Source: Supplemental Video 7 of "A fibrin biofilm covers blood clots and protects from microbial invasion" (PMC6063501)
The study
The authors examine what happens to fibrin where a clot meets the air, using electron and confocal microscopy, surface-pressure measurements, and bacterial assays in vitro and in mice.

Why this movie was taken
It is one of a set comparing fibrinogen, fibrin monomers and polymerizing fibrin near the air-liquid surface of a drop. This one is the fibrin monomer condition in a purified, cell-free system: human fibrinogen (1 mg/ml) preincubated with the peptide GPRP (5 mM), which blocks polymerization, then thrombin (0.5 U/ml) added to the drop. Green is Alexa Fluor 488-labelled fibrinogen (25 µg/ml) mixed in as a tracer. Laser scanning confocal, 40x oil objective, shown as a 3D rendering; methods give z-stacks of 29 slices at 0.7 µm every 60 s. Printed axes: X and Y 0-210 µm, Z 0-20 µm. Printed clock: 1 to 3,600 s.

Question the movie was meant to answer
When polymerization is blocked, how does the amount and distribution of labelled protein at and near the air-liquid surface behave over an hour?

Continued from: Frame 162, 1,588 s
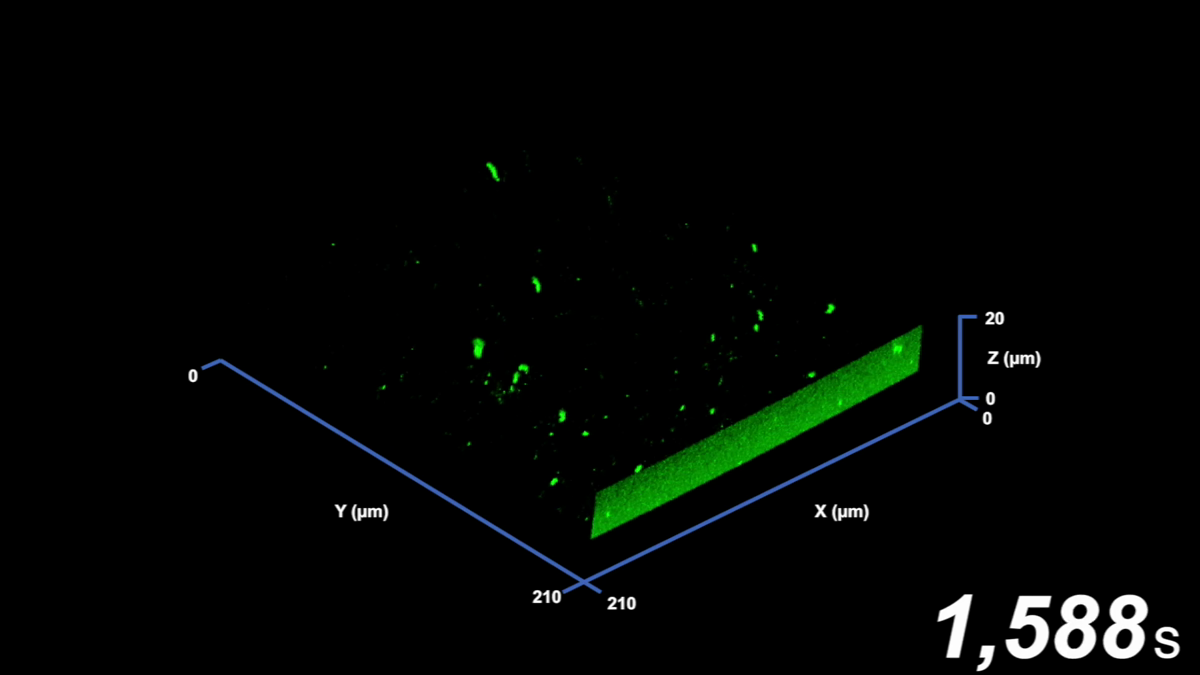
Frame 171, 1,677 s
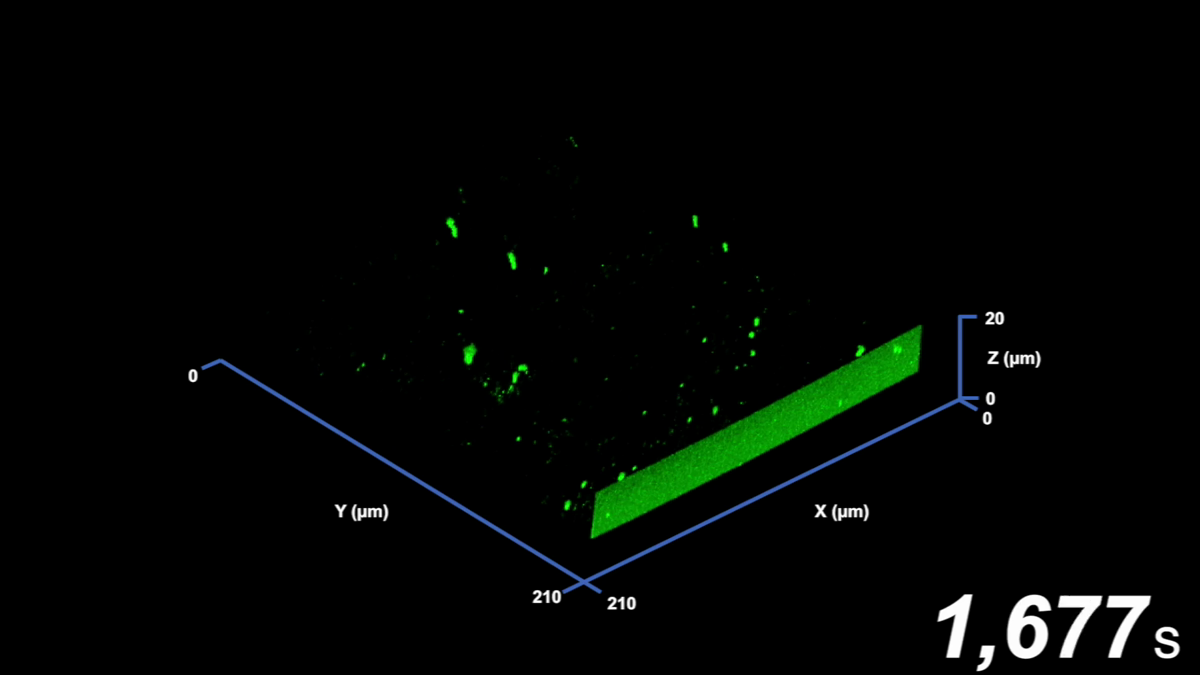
Labelled protein continues to build up in the Y = 210 sheet about 28 minutes after thrombin, and the blocked monomers still form no fibres or mesh. The sheet brightens and becomes more even across two new stacks, by 1,598 s and again by 1,677 s, in smaller steps than before, with most of the gain in its dimmer high-Z part. The aggregate near X = 0 and the small puncta in the sheet keep their places, which favours accumulation in place.

Liquid flow still carries other aggregates toward the sheet. One near X = 0 advances in two similar steps, perhaps 30 µm in all, until it overlaps the sheet's upper edge in this view; contact or capture is not yet shown.

Not every aggregate away from the sheet is suspended: a cluster with fine specks in the middle of the volume stays fixed while its neighbours move. It is probably stuck to a surface, although the movie does not show whether that is the glass or the drop's own surface.

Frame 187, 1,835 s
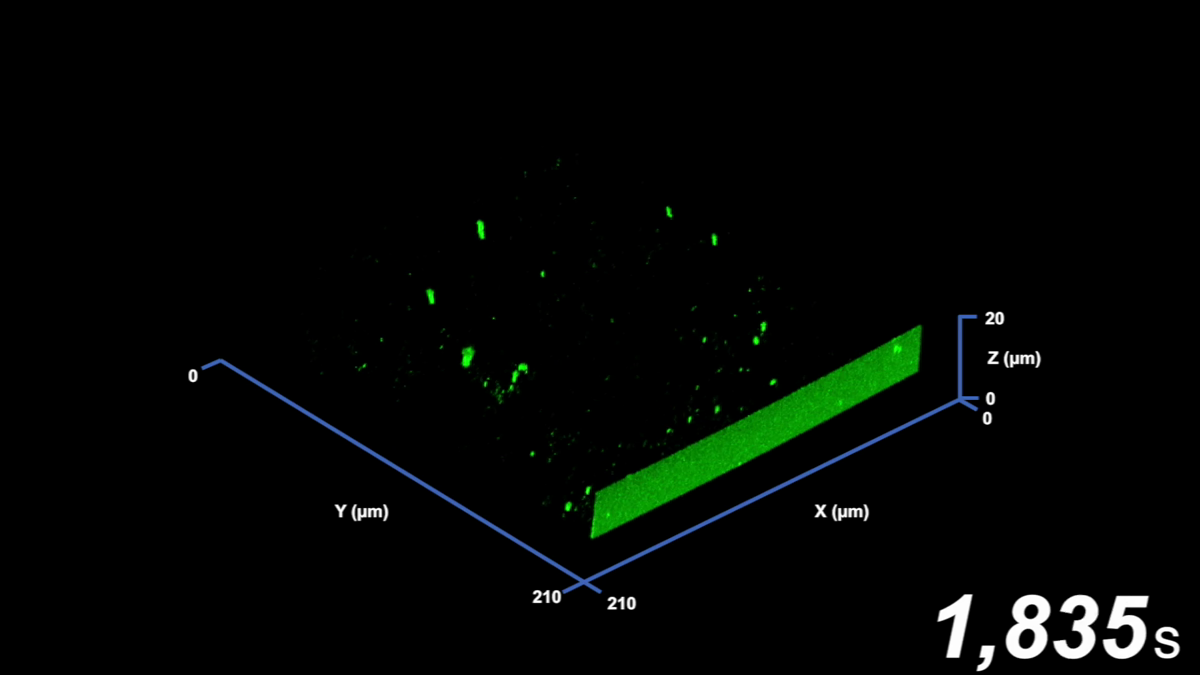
The Y = 210 sheet now gains little: it is at most slightly brighter and more even in the one new stack, which arrived between 1,756 and 1,785 s and is held through 1,835 s. Only its dimmer high-Z part still rises, while the low-Z part has stopped, so the two are converging on one level. That looks like the limit of what the display can show as much as adsorption slowing when sites fill. The blocked monomers still form no fibres or mesh.

The aggregate that had advanced to the sheet's upper edge near X = 0 is gone in this stack, while the sheet-associated aggregate beside it looks unchanged. This gives no support for capture: the liquid probably carried it on, or the sheet now hides it. Flow is also not uniformly toward the surface. Two aggregates farther from the sheet, if they are the same individuals, have moved roughly 5-15 µm away from it, perhaps through recirculation within the drop. The cluster in the middle stays fixed, supporting attachment there.

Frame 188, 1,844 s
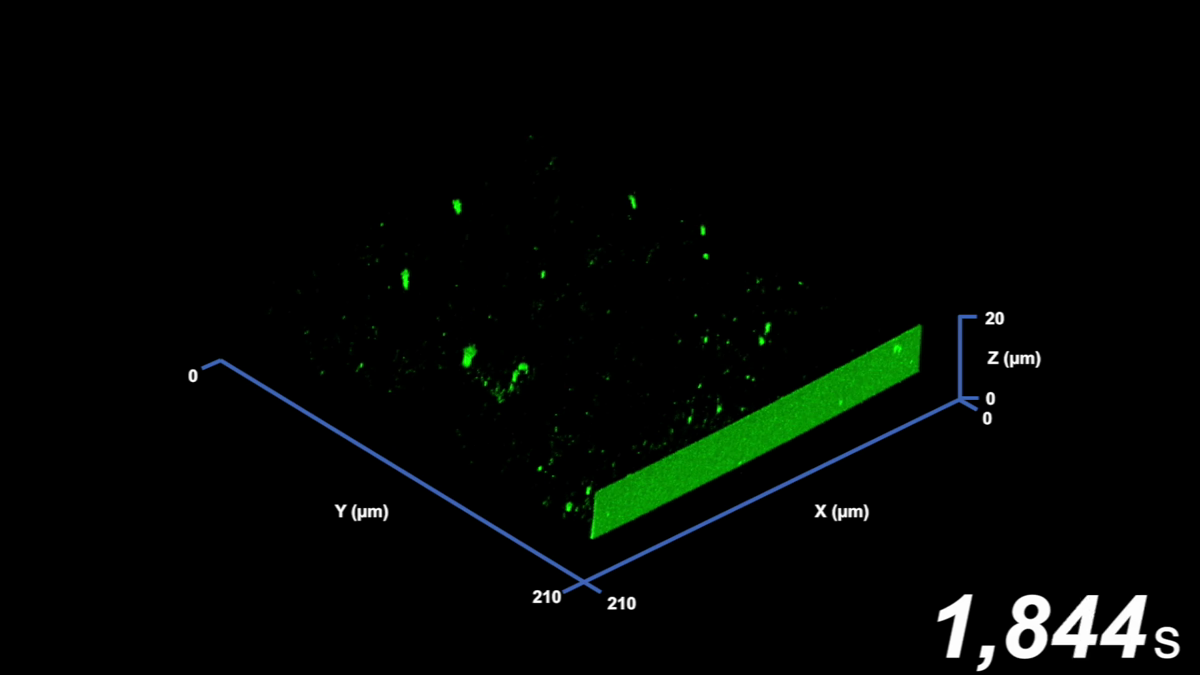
The blocked monomers still form no fibres or mesh. The sheet again gains little: in this new stack its high-Z part reaches the same brightness as the rest, so the face is now almost uniform, with puncta blending into it. Such levelling suggests that the display has reached its limit there, and adsorption need not have slowed. Many faint specks also emerge throughout the liquid. They may be fine aggregates crossing the display threshold as the overall signal rises, or new clumps.

Flow away from the sheet is clearer now. Four aggregates far from it, if they are the same individuals, move roughly 8-18 µm farther off, reflecting the whole stack interval rather than 9 s. A pair nearer the sheet shifts only about 2 µm, slightly toward it, supporting slower liquid there and recirculation in the drop. The middle cluster stays fixed, as do several specks beside the sheet, so those are probably attached too.

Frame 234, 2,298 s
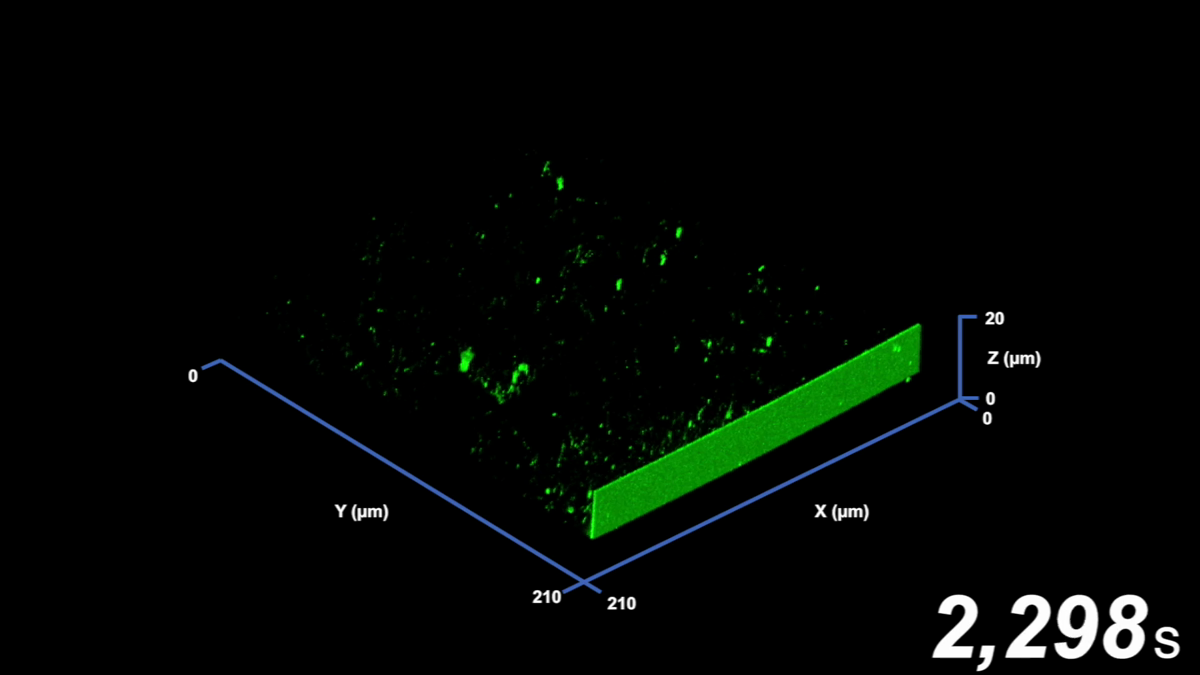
Blocked monomers still form no mesh or continuous film, but small labelled deposits multiply, roughly doubling, most densely beside the Y = 210 sheet and also around the middle cluster, which fills out in place. After 1,992 s many specks persist from stack to stack, so they are probably attached, by fibrinogen or monomer adsorbing and clumping, by monomers linking despite the block, or by fine aggregates settling. Evaporation concentrating the drop, or a general rise in signal, could also bring existing specks over the display threshold.

Large mobile aggregates become fewer. One drifts steadily away from the sheet, roughly 10-20 µm per displayed update, and is gone by 2,180 s, supporting recirculation rather than dissolution.

The sheet's face stops brightening and dims slightly, while its upper edge brightens and specks appear there transiently; a speck at its lower edge near X = 0 persists. A flat face dimming as its rim brightens is more like signal filling in behind a cut through protein-rich liquid, as the rendering shows it, than like loss of adsorbed protein. The face itself is therefore a poor measure of what sits at the drop's surface.

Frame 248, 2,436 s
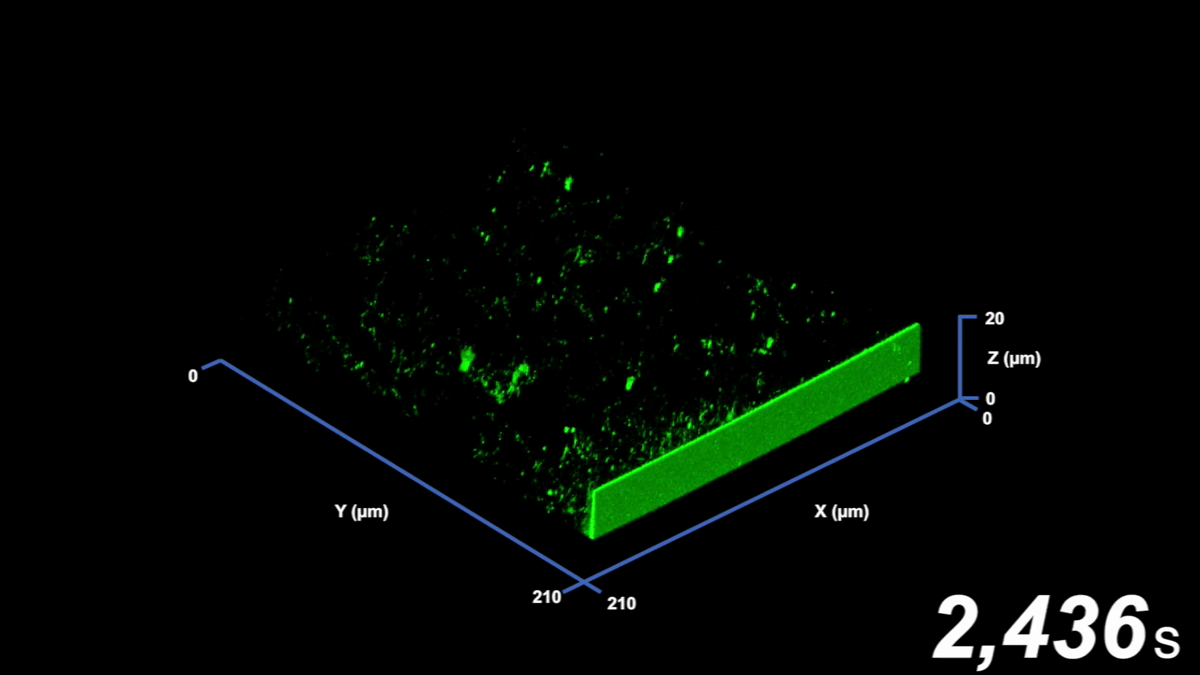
Blocked monomers still form no continuous film or mesh at about 40 minutes, but small labelled deposits keep multiplying, by 2,347 s and more strongly by 2,436 s. New specks fill gaps between persistent ones across much of the volume, most densely beside the Y = 210 sheet, yet most stay discrete. That fits fibrinogen or monomer adsorbing and clumping on a surface without knob-hole linkage, or a little linkage escaping the block, perhaps with fine aggregates settling. The increase in one stack is so widespread that faint existing specks may also be crossing the display threshold together.

The middle cluster does not move but grows by nearly half, with new specks joining its pieces, so labelled protein is collecting there too. Flow still carries a few large aggregates: one, if it is the same individual, moves roughly 15-20 µm over two stacks, toward the sheet and X = 0. Another appears between the cluster and the sheet by 2,347 s, then shifts only a few micrometres.

The sheet's face dims a little further while its upper edge and the haze just behind it brighten. Labelled signal is therefore deepening into the volume from that side, even though the face itself shows no gain.

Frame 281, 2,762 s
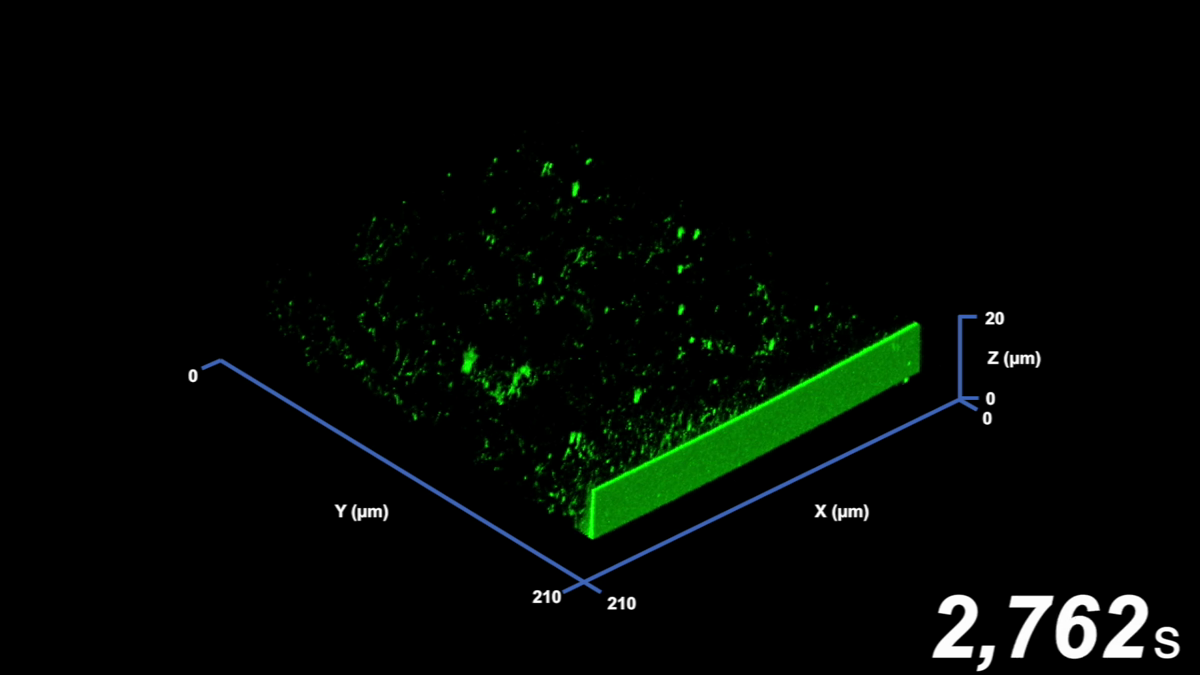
About 46 minutes after thrombin, the blocked monomers still form no mesh or continuous film, and the rise in small labelled deposits has slowed. Many specks beside the Y = 210 sheet and around the middle cluster persist, with a net gain much smaller than in the single stack at 2,436 s, so that jump was not the start of a steady rate. The cluster fills in slightly and shifts by at most a micrometre or two.

Transport changes most. Larger aggregates still rearrange by 2,604 s, when a second one appears beside one far from the sheet, but this group then holds almost still through 2,762 s, across one new stack. Other aggregates creep about 4-15 µm in five minutes, mostly toward the sheet, against 10-20 µm per update earlier. Flow in the drop is probably weakening, or these aggregates are settling or sticking to a surface; a more viscous, evaporating drop is possible, as is trapping by sparse strands too fine to see.

The sheet's face barely changes, but its upper edge keeps brightening, so protein-rich liquid or deposit is still extending inward from that side.

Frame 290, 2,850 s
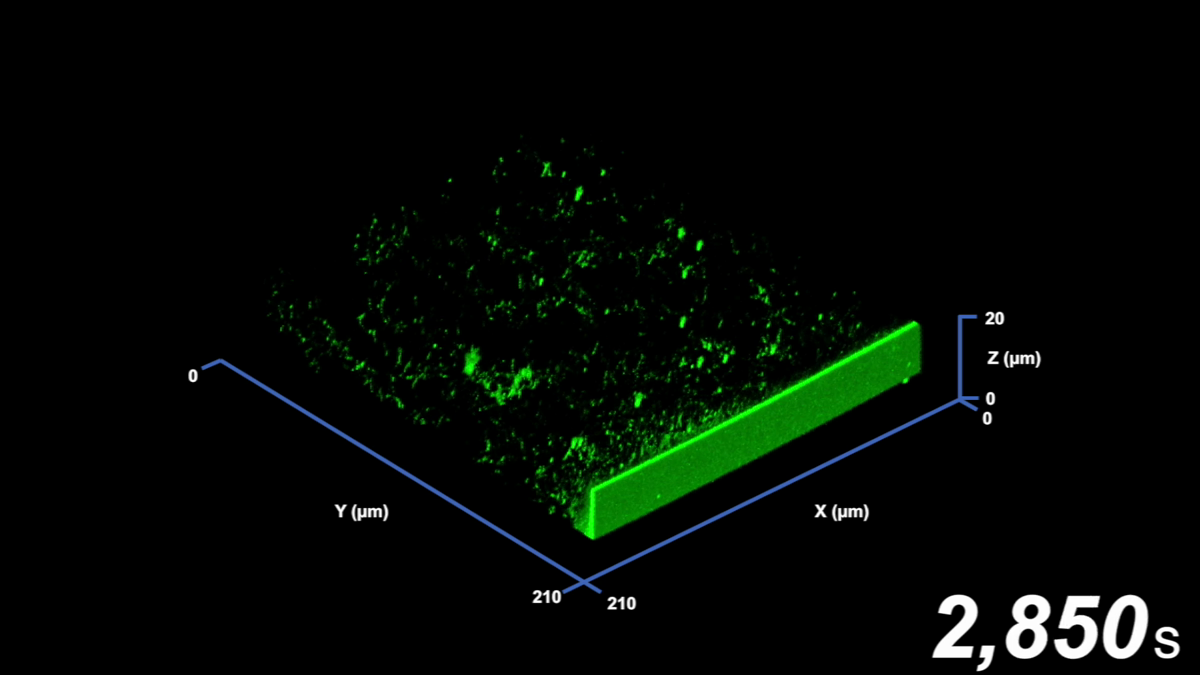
Small labelled deposits multiply sharply again at about 47 minutes, although the blocked monomers still form no mesh or continuous film. The main rise is in the stack that arrives by 2,781 s, when their total area grows by about half; the stack at 2,850 s adds more separate specks but little area. Many specks keep their places, which fits protein adsorbing, clumping or linking on a surface. Because specks, the middle cluster, the sheet's upper edge and the haze behind it all step up together, a broad rise in signal or a focus change probably contributes.

Several deposits are no longer round but look like short rods or threads. Axial blur stretches specks upright in this view, so upright ones prove nothing, but a few run sideways and could be short fibrils.

Transport has slowed but not stopped. Several larger aggregates far from the sheet shift by unequal amounts at 2,850 s, either several micrometres toward it or up to about 3 µm downward; the projection cannot separate flow from settling. Closer to the sheet, others rearrange. The unequal shifts argue against simple stage drift.

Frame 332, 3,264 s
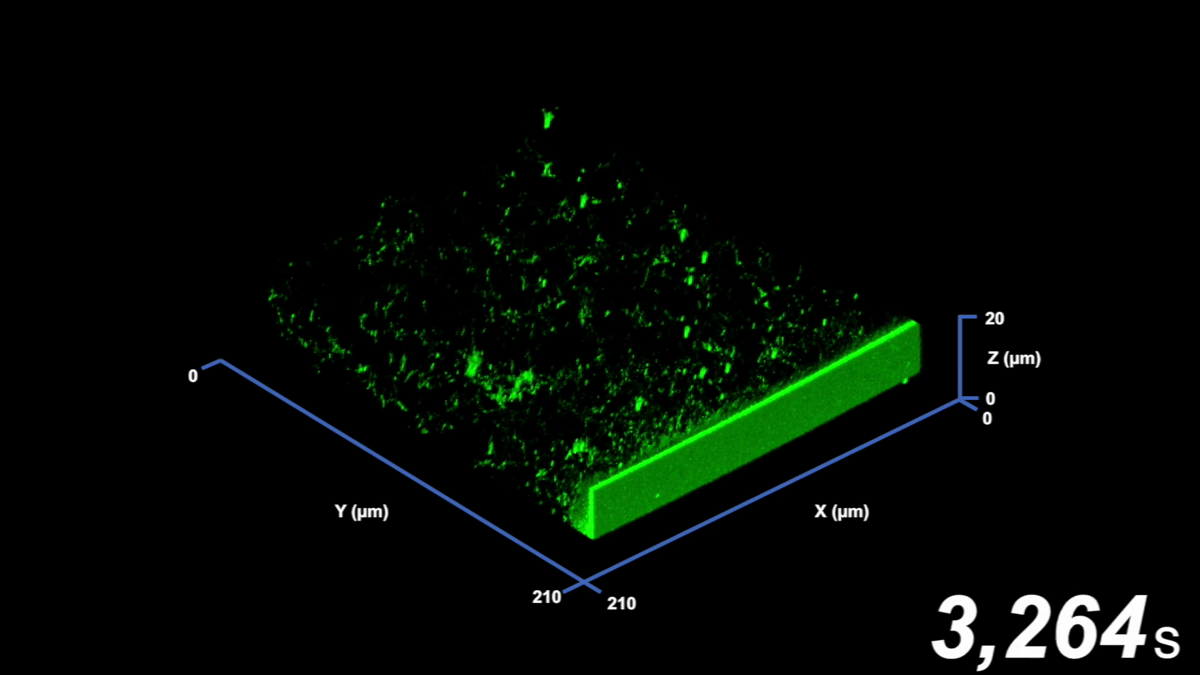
Blocked monomers still form no mesh or continuous film about 54 minutes after thrombin, but small deposits keep increasing, and some now look like sparse strands. After no visible change at 2,919 s, specks fill more gaps in the following stacks, especially toward X = 210 and beside the Y = 210 sheet, with a total gain of roughly a third. Toward X = 0 the arms of a curved strand appear by about 2,940 s and stay in place through later stacks, and similar short curves persist near the X = 210 side. A drifting speck would not be redrawn in the same curve, so these are attached structures, either rows of clumps or short fibrils from linkage that escapes GPRP. That is plausible: in solution, a 600-fold excess of a related GPRP peptide greatly delayed but did not abolish fibrin assembly, probably because knob B still engages [PMC7186824].

Transport continues as a creep. A large aggregate enters high at the X = 0, Y = 0 corner by 2,988 s, is fully visible by 3,057 s, then barely moves. Other large aggregates shift roughly 3-6 µm toward the sheet or downward, while the middle cluster shifts only about 2 µm.

The sheet's face is almost unchanged, but its upper edge and the haze behind it brighten clearly, so labelled signal still deepens inward.

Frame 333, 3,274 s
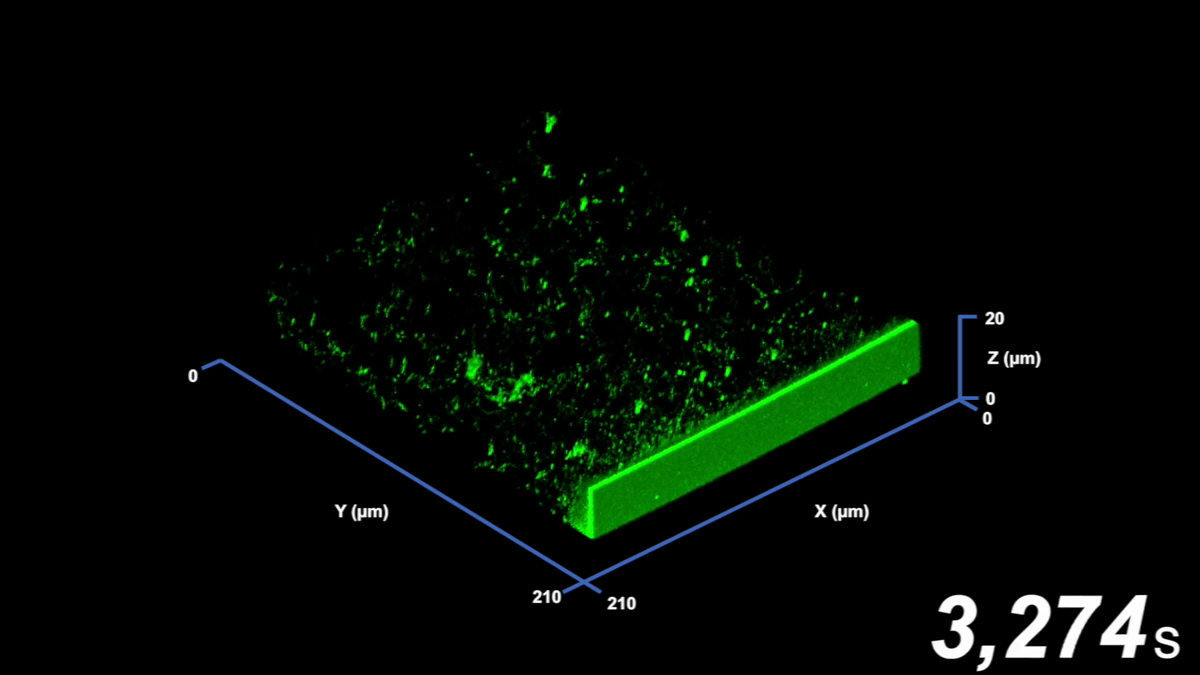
The blocked monomers still form no mesh or continuous film at almost 55 minutes, and the protein only rearranges slightly. A new stack has arrived, so the differences reflect more than a minute rather than 10 s. Fine specks fade in some places, especially toward the X = 210, Y = 0 side, and appear in others, with no clear net gain. Some of this population is therefore still mobile or hovering near the display threshold.

The larger aggregates and middle cluster almost hold their places. Most shift toward the sheet or downward by no more than about 2 µm, a movement shared widely enough that slight stage or focus drift could explain it as well as weak flow or settling.

The curved strand toward X = 0 is not new: its arms have held their place for over five minutes, and specks now bridge the gap between them. A structure that persists and fills in is not a drift trace. It may be a short fibril, or protein adding along a row of clumps; either way it is isolated, not part of a network.

The sheet's face keeps its brightness. A few of its small puncta change places, as expected if it cuts through protein-rich liquid, while the speck at its lower edge stays put.

